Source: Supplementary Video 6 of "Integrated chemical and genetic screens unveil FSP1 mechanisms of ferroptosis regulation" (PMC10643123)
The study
Ferroptosis is a cell death driven by iron-dependent lipid peroxidation; the enzymes GPX4 and FSP1 both act against it. The authors use mutagenesis and compound screens to study how FSP1 works and to test small molecules, including one called viFSP1, on FSP1 from different species.

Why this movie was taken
It belongs to a set of films of cells carrying human, mouse, rat or chicken FSP1, with viFSP1 alone or with liproxstatin-1 (Lip-1), a known ferroptosis inhibitor. Here, mouse embryonic fibroblasts (Pfa1 line) lacking Gpx4 stably express wild-type rat FSP1. They were pretreated with 0.5 µM Lip-1 for 15 min; after one image, viFSP1 was added to 10 µM. One greyscale panel, live imaging on a Nanolive 3D Cell Explorer at 37 °C and 5% CO2; no fluorescent marker is mentioned. One image every 5 min; the printed clock, apparently hours:minutes, runs 00:00 to 07:25. A scale bar is drawn but its length is not given. Done once.

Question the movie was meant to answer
How do the shape, behaviour and survival of these cells change, if at all, over several hours with both compounds present?

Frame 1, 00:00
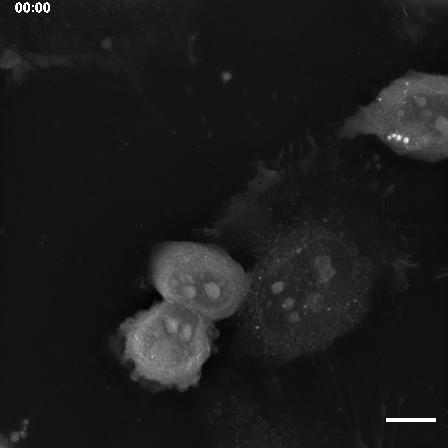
These fibroblasts lack Gpx4, the enzyme that detoxifies phospholipid hydroperoxides, so their membranes depend on the rat FSP1 they express. From other work, FSP1 uses NAD(P)H to reduce ubiquinone and vitamin K at membranes, and the reduced quinones stop lipid radical chains. viFSP1 should disable that defence. Lip-1, already present, traps the same radicals without needing FSP1, so the film asks whether it can keep the cells alive once FSP1 is blocked. This first image should be the baseline before viFSP1.

The cells look alive and structurally intact. Contrast here comes from refractive index, so thick, protein-dense cytoplasm stands out while thin cytoplasm nearly vanishes. One large fibroblast is spread very flat, with a faint lamella, a clear nuclear outline, several dense nucleoli and scattered granules. Beside it, two compact cells press together, each retaining dense cytoplasm and distinct nucleoli; they may be recent daughters, but a single frame cannot show this. The lower one has a scalloped margin, probably ruffles or small blebs from an active cortex. A cell nearer the field's edge holds a few highly refractile bodies, probably lipid droplets. No cell shows the swollen, diluted cytoplasm or large clear balloons typical of ferroptotic rupture.

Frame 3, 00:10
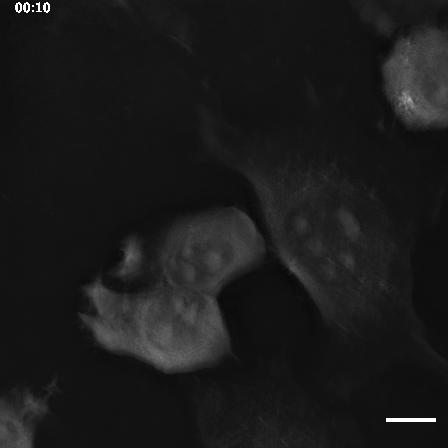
The compact pair is spreading and becoming motile, which needs working actin, adhesions and energy supply. By 00:05 the lower cell has lost its scalloped margin and sent out a pointed protrusion, which widens by 00:10; its partner extends a ruffled one alongside. Blebbing or ruffling that resolves within five minutes is cortical remodelling, not membrane failure. Re-spreading strengthens the guess that these are recent daughters, although the division itself was not recorded.

The large flat fibroblast withdraws from the pair, leaving a cell-free gap by 00:05 and then a smooth, concave, thickened edge. That shape suggests actomyosin tension between adhesions, perhaps with contact inhibition of locomotion. The cell with refractile bodies pulls in its tail and rounds.

Loss of focus at 00:10 probably explains the vanished granules and dimmer nucleoli. No cell ruptures, but ten minutes is too early to judge protection. Fluid disturbance during viFSP1 addition could also have prompted some of these movements.

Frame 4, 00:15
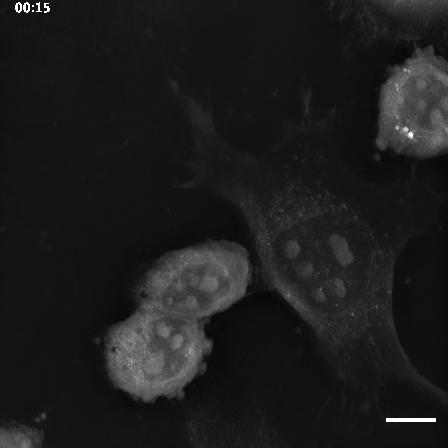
The compact pair has not kept spreading. Both cells now have rounded outlines without the broad protrusions seen five and ten minutes earlier, and the lower one again carries small knobs along its free margin. The cell with refractile bodies has similar knobs. These are probably cortical blebs, formed where actomyosin pressure lifts membrane from the cortex, though ruffles seen at this height are possible. The blurred image at 00:10 cannot account for this, because the pair's protrusions and knob-free margins were already sharp at 00:05. The pair therefore switches between protruding and blebbing within minutes.

The cells still keep their contents: cytoplasm is dense and granular, nuclei are outlined, and nucleoli are distinct. The few tiny dark spots in the pair are probably vacuoles, far smaller than ferroptotic balloons. The large fibroblast stays spread, its reappearing granules supporting defocus at 00:10. It holds concave edges between tapered processes, consistent with tension between adhesions. Blebbing alone does not show that Lip-1 is failing.

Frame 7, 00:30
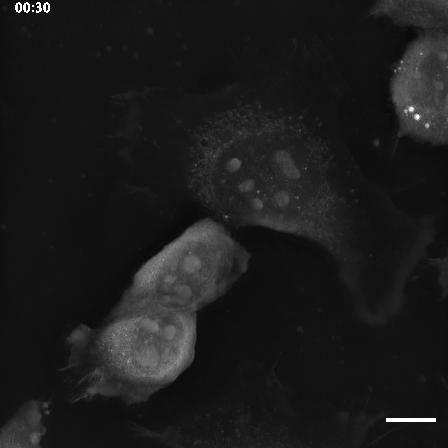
The large fibroblast is migrating, which requires coordinated adhesion turnover, actomyosin contraction and actin assembly. It releases its long processes beside the pair, and its nucleus shifts most between 00:15 and 00:20, as expected when rear adhesions let go and stored tension recoils the cell body. The cell stays compact at 00:25, then by 00:30 extends broad, faint lamellae on two sides. Its contraction was therefore reversible, and its nucleoli and perinuclear granules remain distinct.

The lower cell of the pair keeps blebbing through 00:25. By 00:30 its inner margin is smooth and its outer side carries a spread, spiky protrusion, probably lamella with filopodia or retraction fibres. Its partner elongates toward the fibroblast. This strengthens the view that the blebs were reversible cortical activity, probably giving way to actin-driven spreading.

No cell balloons or loses its dense contents. That cannot yet be credited to Lip-1: in the companion film of rat FSP1 cells given viFSP1 alone, most cells are also still spread and intact at half an hour.

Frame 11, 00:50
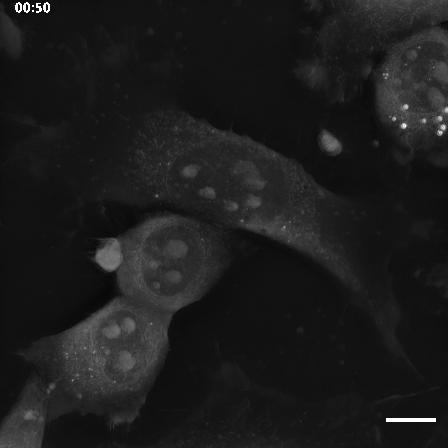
The compact pair flattens as it spreads, still driven by working actin and adhesions. The lower cell throws out a broad, ruffled lamella by 00:35, withdraws much of it by 00:40, then broadens again to meet a neighbour. Small dark vacuoles at that lamella's base at 00:35 are mostly gone by 00:45. They are probably macropinosomes, fluid gulped in by ruffles, rather than early ballooning. Both cells look less dense, probably because they are thinner. Slight swelling could contribute, but their granules, nuclear outlines and nucleoli stay crisp.

The partner's protrusion reaches the large fibroblast by 00:45. At 00:50 its body is rounder, and its opposite side carries a dense, spiky knob, probably a collapsed protrusion with retraction fibres, although a bleb is possible.

The fibroblast narrows its trailing lamella into a tail, then abruptly withdraws its upper process between 00:45 and 00:50, becoming crescent-shaped. A compact body now nearby may be a shed remnant. No cell ruptures, which remains consistent with Lip-1 protection.

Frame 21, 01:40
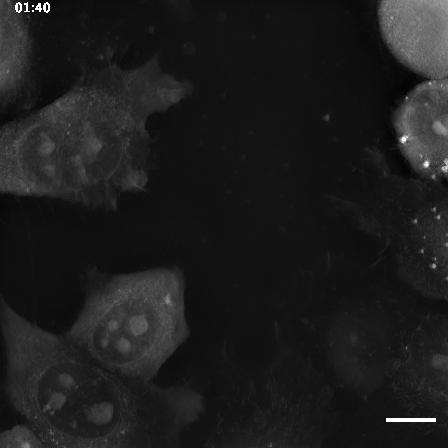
The large fibroblast keeps migrating, still able to break and rebuild adhesions nearly two hours in. Its long tail thins by 01:00 and is gone by 01:10, while new lamellae spread on other sides. It separates from the pair by 01:20, then pushes a new front into open space: a lamella appears at 01:25, lengthens into a process at 01:30 and broadens by 01:35. Between 01:35 and 01:40 that front collapses and the nucleus recoils away from it, leaving a ragged margin with probable retraction fibres. The pair stay in contact, and the partner's dense knob is gone by 01:00, so it was reversible.

A neighbour of the droplet-bearing cell pulls in its lamella by 01:05, then becomes a smooth, dense dome without visible nucleoli from 01:20. This may be mitotic rounding, in which nucleoli disassemble; a different optical height could look similar, and density does not exclude stress, because in the companion film with viFSP1 alone cells first round up dense and swell only hours later. The droplet-bearing cell briefly protrudes at 01:30.

The compact body lies against that neighbour's lamella at 01:00, so its origin in the fibroblast is doubtful. No cell visibly ruptures.

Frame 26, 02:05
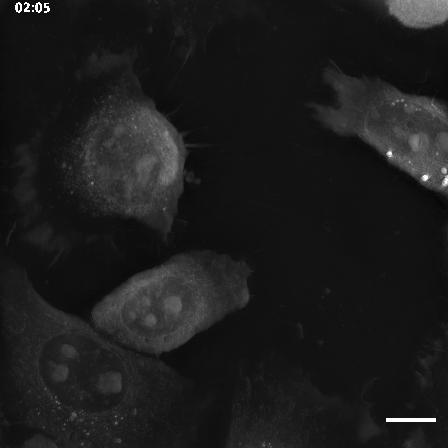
The large fibroblast changes direction again, so it can still reorganise its actin and adhesions two hours in. The margin that had collapsed at 01:40 protrudes once more: by 01:50 it becomes a broad, thin lamella reaching into open space. The nucleus and cytoplasm follow, and a tail is pulled in by 02:00. Between 02:00 and 02:05 this front collapses in turn, leaving spikes that are probably retraction fibres, while a faint lamella spreads on the opposite side. The dense ridge at the collapsed edge is probably cytoplasm heaped up by actomyosin recoil. Tiny dark vacuoles at 01:45 do not persist.

The pair's upper cell polarises more steadily, with a ruffled lamella from 01:50 and a smooth rear still against its flattened partner. The droplet-bearing cell protrudes, rounds, then extends a forked lamella by 02:05.

The dense dome drifts largely out of view without a visible division, so mitosis remains unconfirmed. No visible cell balloons or ruptures.

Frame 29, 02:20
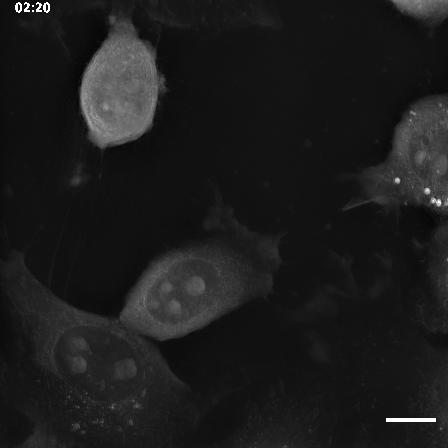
The large fibroblast stretches between opposite attachments, then recoils in a single five-minute step. Between 02:05 and 02:15 it draws in its side lamella and becomes a long spindle, with a forked lower process that reaches the pair's flattened cell. By 02:20 that process is gone and the body is a compact oval, shifted toward its remaining upper attachment, with thin strands, probably retraction fibres, and a small patch of material behind it. Actomyosin tension probably tore the lower adhesions free, perhaps helped by contact with the neighbour. Its cytoplasm looks denser because the cell has thickened. That is unlike late ferroptotic swelling, but not decisive, since cells given viFSP1 alone in the companion film also become compact and dense before they swell. Its nucleoli are now hard to see, so early mitotic rounding or stress remains possible.

The pair's upper cell advances behind a spiky front that broadens by 02:20, narrowing its contact with its partner. The droplet-bearing cell withdraws its forked lamella by 02:10, then protrudes in a new direction. No cell balloons or ruptures.

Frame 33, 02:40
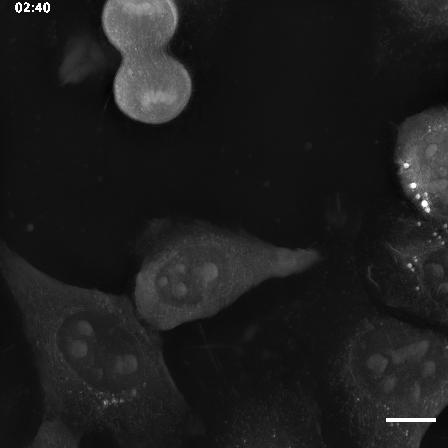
The large fibroblast is dividing, which settles the question left at 02:20: its compaction was the start of mitotic rounding, rather than only a migratory recoil. It becomes a smooth sphere by 02:30, anchored by thin retraction fibres and without visible nucleoli, as expected once the nucleus disassembles and cortical actomyosin and osmotic pressure stiffen the cell. Between 02:35 and 02:40 it passes into late anaphase: two dense parallel bars, almost certainly the separated chromosome sets, lie in opposite lobes while a contractile ring pinches between them. Spindle, cortex and membrane therefore still work. This does not by itself show protection by Lip-1: in the companion film with viFSP1 alone, a cell also furrows at 02:25.

Where the dense dome stood, a thin, feathery lamella spreads from 02:25, so its rounding was probably reversible or ended in an unseen division. The pair's upper cell first spreads several ragged lamellae, then narrows to one tapered process by 02:40. The droplet-bearing cell throws out a spiky protrusion at 02:25 and has withdrawn it by 02:30. No visible cell balloons or ruptures.

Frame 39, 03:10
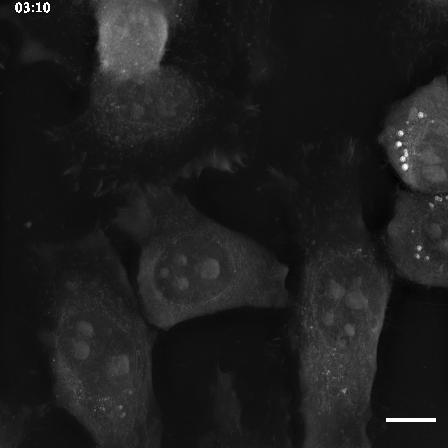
The large fibroblast completes furrow ingression, and its lower daughter returns to interphase-like spreading. By 02:45 only a narrow bridge joins the daughters; they then press together, so final abscission cannot be seen. Both remain compact until 02:55, then the lower daughter flattens within one five-minute step behind a ruffled, spiky lamella. Falling mitotic kinase activity probably softens its cortex and lets adhesions and actin networks rebuild. Faint bodies, probably re-forming nucleoli, are visible by 03:10. Its sister stays thick, so the two respread out of step. Respreading is the telling step: in the companion film with viFSP1 alone, daughters furrowed by 02:30 stay round for an hour and a half, then merge back into one rounded body.

The pair's upper cell sends a new process that reaches the daughter's lamella by 03:10, while its flattened partner narrows after withdrawing its tail. The large cell beside them releases its lateral lamella by 02:55, then elongates along a new axis. The droplet-bearing cell spreads at 02:50 and rounds again, keeping its droplets. No visible cell balloons or ruptures, and the respreading fits protection by Lip-1 beyond three hours.

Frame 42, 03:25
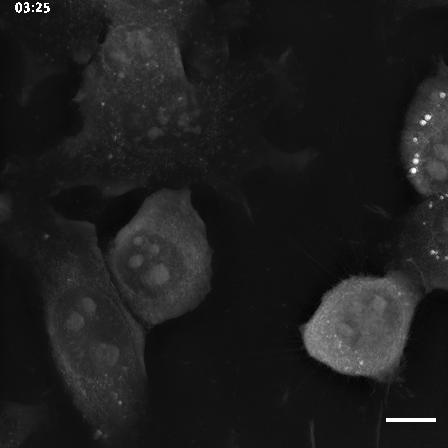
The large cell beside the droplet-bearing cells contracts abruptly, and this may be a second entry into mitosis. It draws in its tail by 03:15, then flattens and extends a spiky process at 03:20. By 03:25 it is a compact, dense body among thin retraction fibres, so actomyosin has pulled the cell in while some adhesions held. Its nucleoli look hazier but remain visible, so prophase is possible and simple recoil is not excluded. Density rules out swelling but not early damage, because cells given viFSP1 alone in the companion film are also rounding into dense bodies by 03:20.

The upper daughter stays thick through 03:20, then flattens within one step, confirming that the lag behind its sister was delay rather than failure to respread. Both now show nucleolus-like bodies and broad, thin cytoplasm.

The pair's upper cell withdraws its processes by 03:15; a dense spiky knob, probably collapsed protrusion, is resorbed by 03:20. It stays pressed against its partner, with crisp nucleoli. The lower droplet-bearing cell flattens by 03:25. Most visible cells remain flat, unlike those in the companion film, consistent with protection by Lip-1.

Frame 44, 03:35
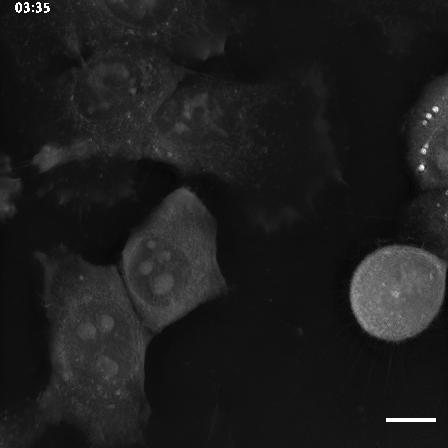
The large cell beside the droplet-bearing cells is very probably entering mitosis, which strengthens the reading left open at 03:25. By 03:30 it rounds into a smooth, dense body and its nucleoli and clear nuclear outline disappear; at 03:35 it is nearly spherical, still held by fine retraction fibres. Loss of nucleoli together with rounding fits nuclear disassembly and cortical stiffening better than simple recoil. It also argues against early ferroptotic rounding, since the rounded, non-dividing cells in the companion film with viFSP1 alone keep their nuclei and nucleoli. No chromosome plate or furrow is visible yet, and the small refractile cluster near its centre cannot be identified.

The right-hand daughter spreads a broad lamella into open space. Both daughters' nuclei now hold irregular, branched dense bodies, probably nucleoli still reassembling in early G1. The pair's upper cell reaches under the daughters' margin at 03:30, then draws back to a blunt tip as that margin withdraws into a concave, tensed edge. Its flattened partner pulls in its upper extension, then widens. No cell balloons or ruptures, consistent with continued Lip-1 protection.

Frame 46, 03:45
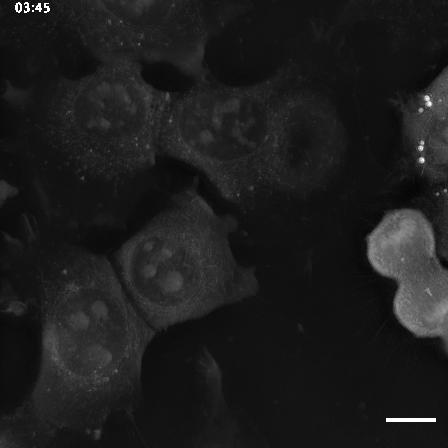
The large cell beside the droplet-bearing cells divides, confirming the mitosis inferred at 03:35. At 03:40 it is still round, with a faint dense band that is probably the metaphase plate. By 03:45 two dense masses, almost certainly sister chromosome sets, lie in opposite lobes, separated roughly perpendicular to that band, while a contractile ring furrows between them. The spindle and cortex therefore work through anaphase. The refractile cluster is not the chromosomes; a similar speck remains between them, probably a granule. This cell was still spread at 03:20 and entered mitosis when most cells in the companion film with viFSP1 alone had already withdrawn and rounded, so it is better evidence of sustained health than the first division, though it may already have been in G2 when viFSP1 was added.

The earlier daughters' nuclei look larger and clearly outlined, with several nucleolus-like bodies. The right-hand daughter's broad lamella shrinks to a rounded lobe with a faint centre, probably thin cytoplasm, though early swelling cannot be excluded. The pair's upper cell spreads a new ruffled lamella. No cell visibly ruptures, consistent with Lip-1 protection.

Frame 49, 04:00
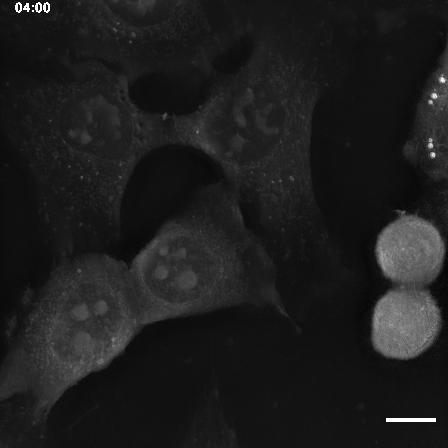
The second mitotic cell completes furrow ingression more than an hour after the first. By 03:50 its contractile ring has narrowed the waist to a thin bridge while both daughters bulge irregularly, probably as cortical pressure pushes out weak spots. By 03:55 both are smooth spheres, so the cortex has recovered. They press closer by 04:00, still dense, and abscission cannot be judged.

The first division's daughters migrate apart, their nuclei separating while their contact thins between concave, tensed margins. A small dense body persists in this strip; it may be the midbody, though its identity is unproven. The right-hand daughter's pale-centred lobe is gone by 03:50, replaced by broad lamella, so it was thin cytoplasm rather than early swelling.

The pair's flattened partner pulls in its lower margin, thickens and polarises away, shortening their contact; the upper cell's ruffled edge narrows into a tail. No visible cell balloons or ruptures, consistent with Lip-1 protection at four hours.

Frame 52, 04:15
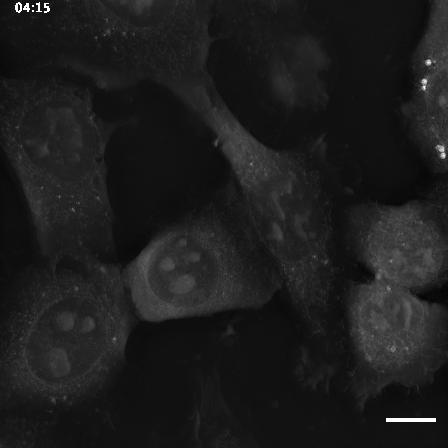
The second division's daughters leave mitosis and respread, about 30 minutes after anaphase, within the range set by the first division's daughters. Both are still round at 04:05; the upper one becomes pointed by 04:10, then both flatten by 04:15 behind ruffled, spiky lamellae. Nucleolus-like bodies become clearer as they do so, suggesting that nuclei are re-forming. Their dimming matches thinning cytoplasm; granules and organised margins argue against rupture. Two specks at their junction may mark the intercellular bridge.

The first daughters separate: their contact thins to a strand by 04:10 and has parted by 04:15. The dense body apparently stays with the right-hand daughter, strengthening the midbody reading without proving it. That daughter becomes a long, polarised cell, its nucleus advancing away from a stretched rear.

The pair's upper cell withdraws its tail; its partner flattens again, reversing its thickening. A hazy body appears near the top, too defocused to judge. No clearly resolved cell ruptures, consistent with Lip-1 protection.

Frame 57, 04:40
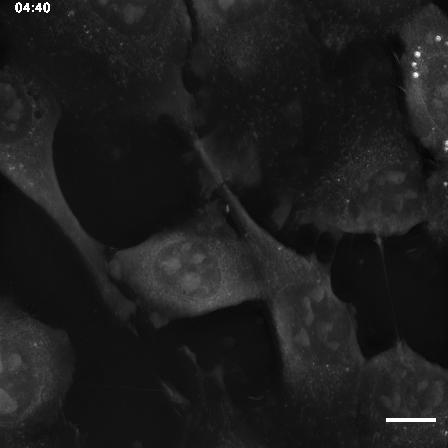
The second division's daughters are now crawling apart, so they have regained working adhesions and polarity within an hour of anaphase. They flatten fully by 04:20, and their nuclei show several nucleolus-like bodies by 04:30. They separate mostly between 04:35 and 04:40, leaving one taut, straight thread between their tensed margins. This is probably the stretched intercellular bridge, which would mean abscission is incomplete, though a retraction fibre is possible and no midbody is evident.

The first daughters keep migrating in opposite directions, each drawing its rear into a long tail. The left one holds a few tiny dark vacuoles beside its nucleus, far smaller than ferroptotic balloons.

The original pair finally parts: the flattened partner contracts from 04:25, thickens and moves away, its nucleoli still distinct. The upper cell stays behind, with small knobs at its freed end, probably blebs or retraction remnants.

Another cell spreads a thin lamella in from the top; the hazy body's identity remains unclear. No resolved cell ruptures, consistent with Lip-1 protection.

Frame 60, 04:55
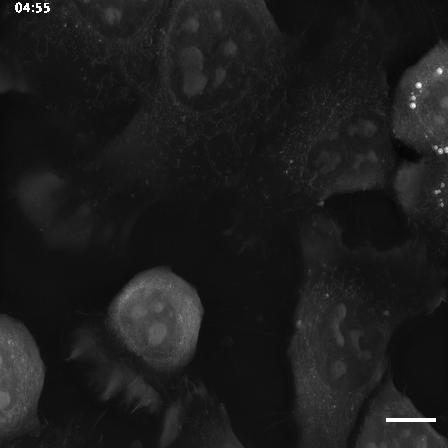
The pair's upper cell loses its neighbours on both sides and recoils. By 04:50 it is stretched between them: one end joins the left daughter's thinning tail, and the opposite margin abuts the right-hand daughter, whose own long rear tail, still carrying the midbody-like dense body, runs along the upper cell's edge. Both tails have gone by 04:55, and the upper cell is compact and dense. Release of tension as these migrating daughters let go explains so fast a step. Nucleoli and nuclear outline persist, so mitotic entry is unproven. Density excludes swelling but not stress, because cells given viFSP1 alone in the companion film are round and dense at this time.

The thread between the second division's daughters disappears by 04:45, leaving small remnants. This fits abscission or a snapped retraction fibre. The right-hand daughter then spreads a broad lamella into that gap.

A cell with a large, multi-nucleolar nucleus advances from the top, its thin cytoplasm showing a fine filamentous network, probably mitochondria. A hazy body crosses the gap ahead of it; it could be a thick ruffle above the layer, a floating body or a detached dead cell. No resolved cell ruptures, consistent with Lip-1 protection.

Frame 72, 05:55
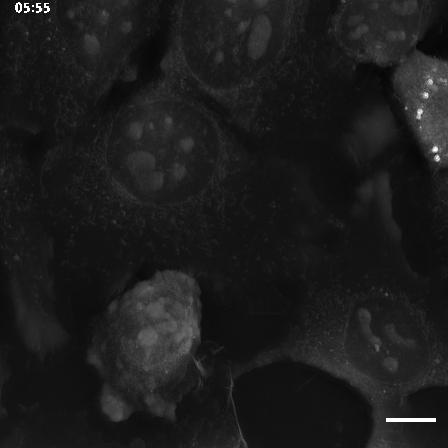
The pair's upper cell is still in interphase and remodels its surface. Its nucleoli and nuclear outline stay visible past half an hour after recoil, weakening the mitotic-entry option from 04:55. It remains round and becomes densest by 05:10, then pushes out blunt lobes by 05:25, covering roughly a quarter more area than at 05:10 while its body dims by about a third by 05:45, as expected if it partly flattens. From 05:35 its surface is lumpy and folded. Excess membrane from contraction probably forms dorsal ruffles or blebs. Persistent blebbing could also signal early stress or apoptosis, but the lobes remain dense rather than becoming clear balloons.

The cell with the multi-nucleolar nucleus migrates into the open area, its thin cytoplasm following; the nucleus is larger than its neighbours', possibly polyploid, and another cell advances behind it. Toward the droplet-bearing cells, the second division's upper daughter and the first division's right-hand daughter stay joined around a gap until 05:30, then part by 05:35. The upper one withdraws with a ruffled trailing edge; the other recoils, elongates, and holds concave, tensed margins by 05:55.

Several hazy shapes now come and go, so the earlier hazy body cannot be followed reliably. No resolved cell ruptures, consistent with Lip-1 protection near six hours.

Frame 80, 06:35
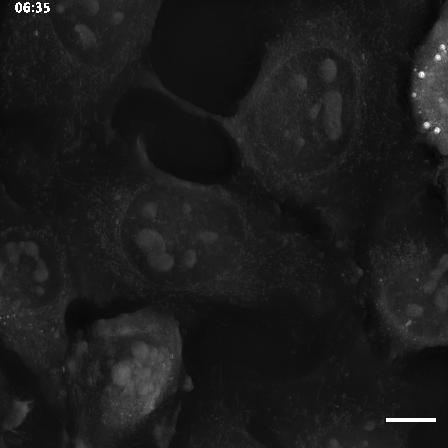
The compact cell, formerly the pair's upper member, smooths its surface but does not clearly respread. It remains folded through 06:15; by 06:35 its outline is smoother, with a thin, ruffled skirt, while its dense body neither widens nor dims appreciably. Of the round bodies clustered inside it, some are probably nucleoli and others surface folds. The smoothing weakens the apoptosis option from 05:55, and steady brightness without enlargement gives no sign of ferroptotic swelling, which cells in the companion film with viFSP1 alone show by this time.

The cell with the large nucleus keeps advancing toward it, while the one behind veers toward the droplet-bearing cell. Both lose much of their contact with the upper neighbour by 06:15, opening a cell-free gap whose smooth, concave edges suggest actomyosin tension. By 06:30 a thin cytoplasmic bridge spans it.

The first division's right-hand daughter withdraws its long process at 06:00, contracts to the margin by 06:05 and almost leaves view, then returns behind a ruffled lamella at 06:15. A bright rod in its nucleus at 06:00 is there again from 06:20, supporting its identity. Hazy shapes still come and go, some as dense, spiky knobs with trailing threads, probably retracting protrusions. No resolved cell ruptures, consistent with Lip-1 protection past six and a half hours.

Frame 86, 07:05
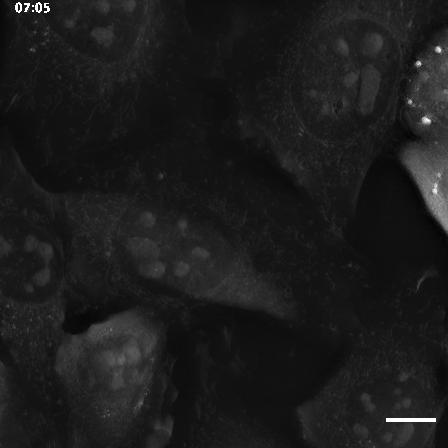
The fibroblasts are still closing and opening gaps by active motility, so adhesion turnover and actin assembly continue past seven hours. Thin lamellae spread across the upper gap between 06:40 and 06:50, absorbing its cytoplasmic bridge. Meanwhile the returned daughter beside the droplet-bearing cells pulls away: a gap opens by 06:40, enlarges as its last visible contact parts between 06:50 and 06:55, and the cell has left view by 07:00. Smooth, taut margins around that gap suggest actomyosin tension, not lysis.

The cell with the large nucleus polarises, gathering denser cytoplasm into a tapered process by 07:05; its nuclear outline is hazier, but its nucleoli remain. Its follower keeps a fine cytoplasmic network and shows a few tiny dark vacuoles over the nucleus, clear from 06:55, too small to call ballooning. The compact cell loosens slightly at its edges, and its nucleus, with a few separate nucleoli, becomes easier to see. A multi-nucleolar cell enters from below. No resolved cell ruptures, consistent with continued Lip-1 protection.

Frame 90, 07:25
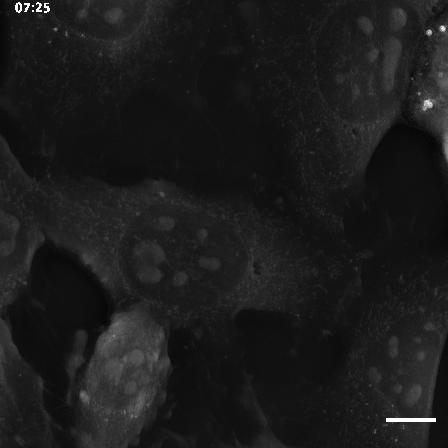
The fibroblasts are still redistributing tension and adhesions as the film ends. The cell with the large nucleus reverses the tapered polarity seen at 07:05. It flattens and regains a clear nuclear outline, then between 07:15 and 07:20 draws back its upper lamella, reopening the upper gap along a ruffled margin. The multi-nucleolar cell from below makes contact with it.

The compact cell becomes narrower, denser and ridged by 07:25, as the gap beside it widens. Its nucleoli persist, so this is probably contraction rather than swelling. The follower shifts its nucleus away from the large-nucleus cell. Its dark vacuoles remain small, and a similar cluster now lies beside the large cell's nucleus; these are probably vesicles, though mild stress is possible.

No resolved cell balloons or ruptures over 07:25, and two cells divided with daughters that respread. In the companion film of the same rat FSP1 line given viFSP1 alone, cells round up by 03:30 and by 07:25 the visible cells are rounded, several of them swollen and pale with stark nuclei. That contrast supports rescue by Lip-1, though each condition was filmed once and neither film measures FSP1 activity or lipid peroxidation.

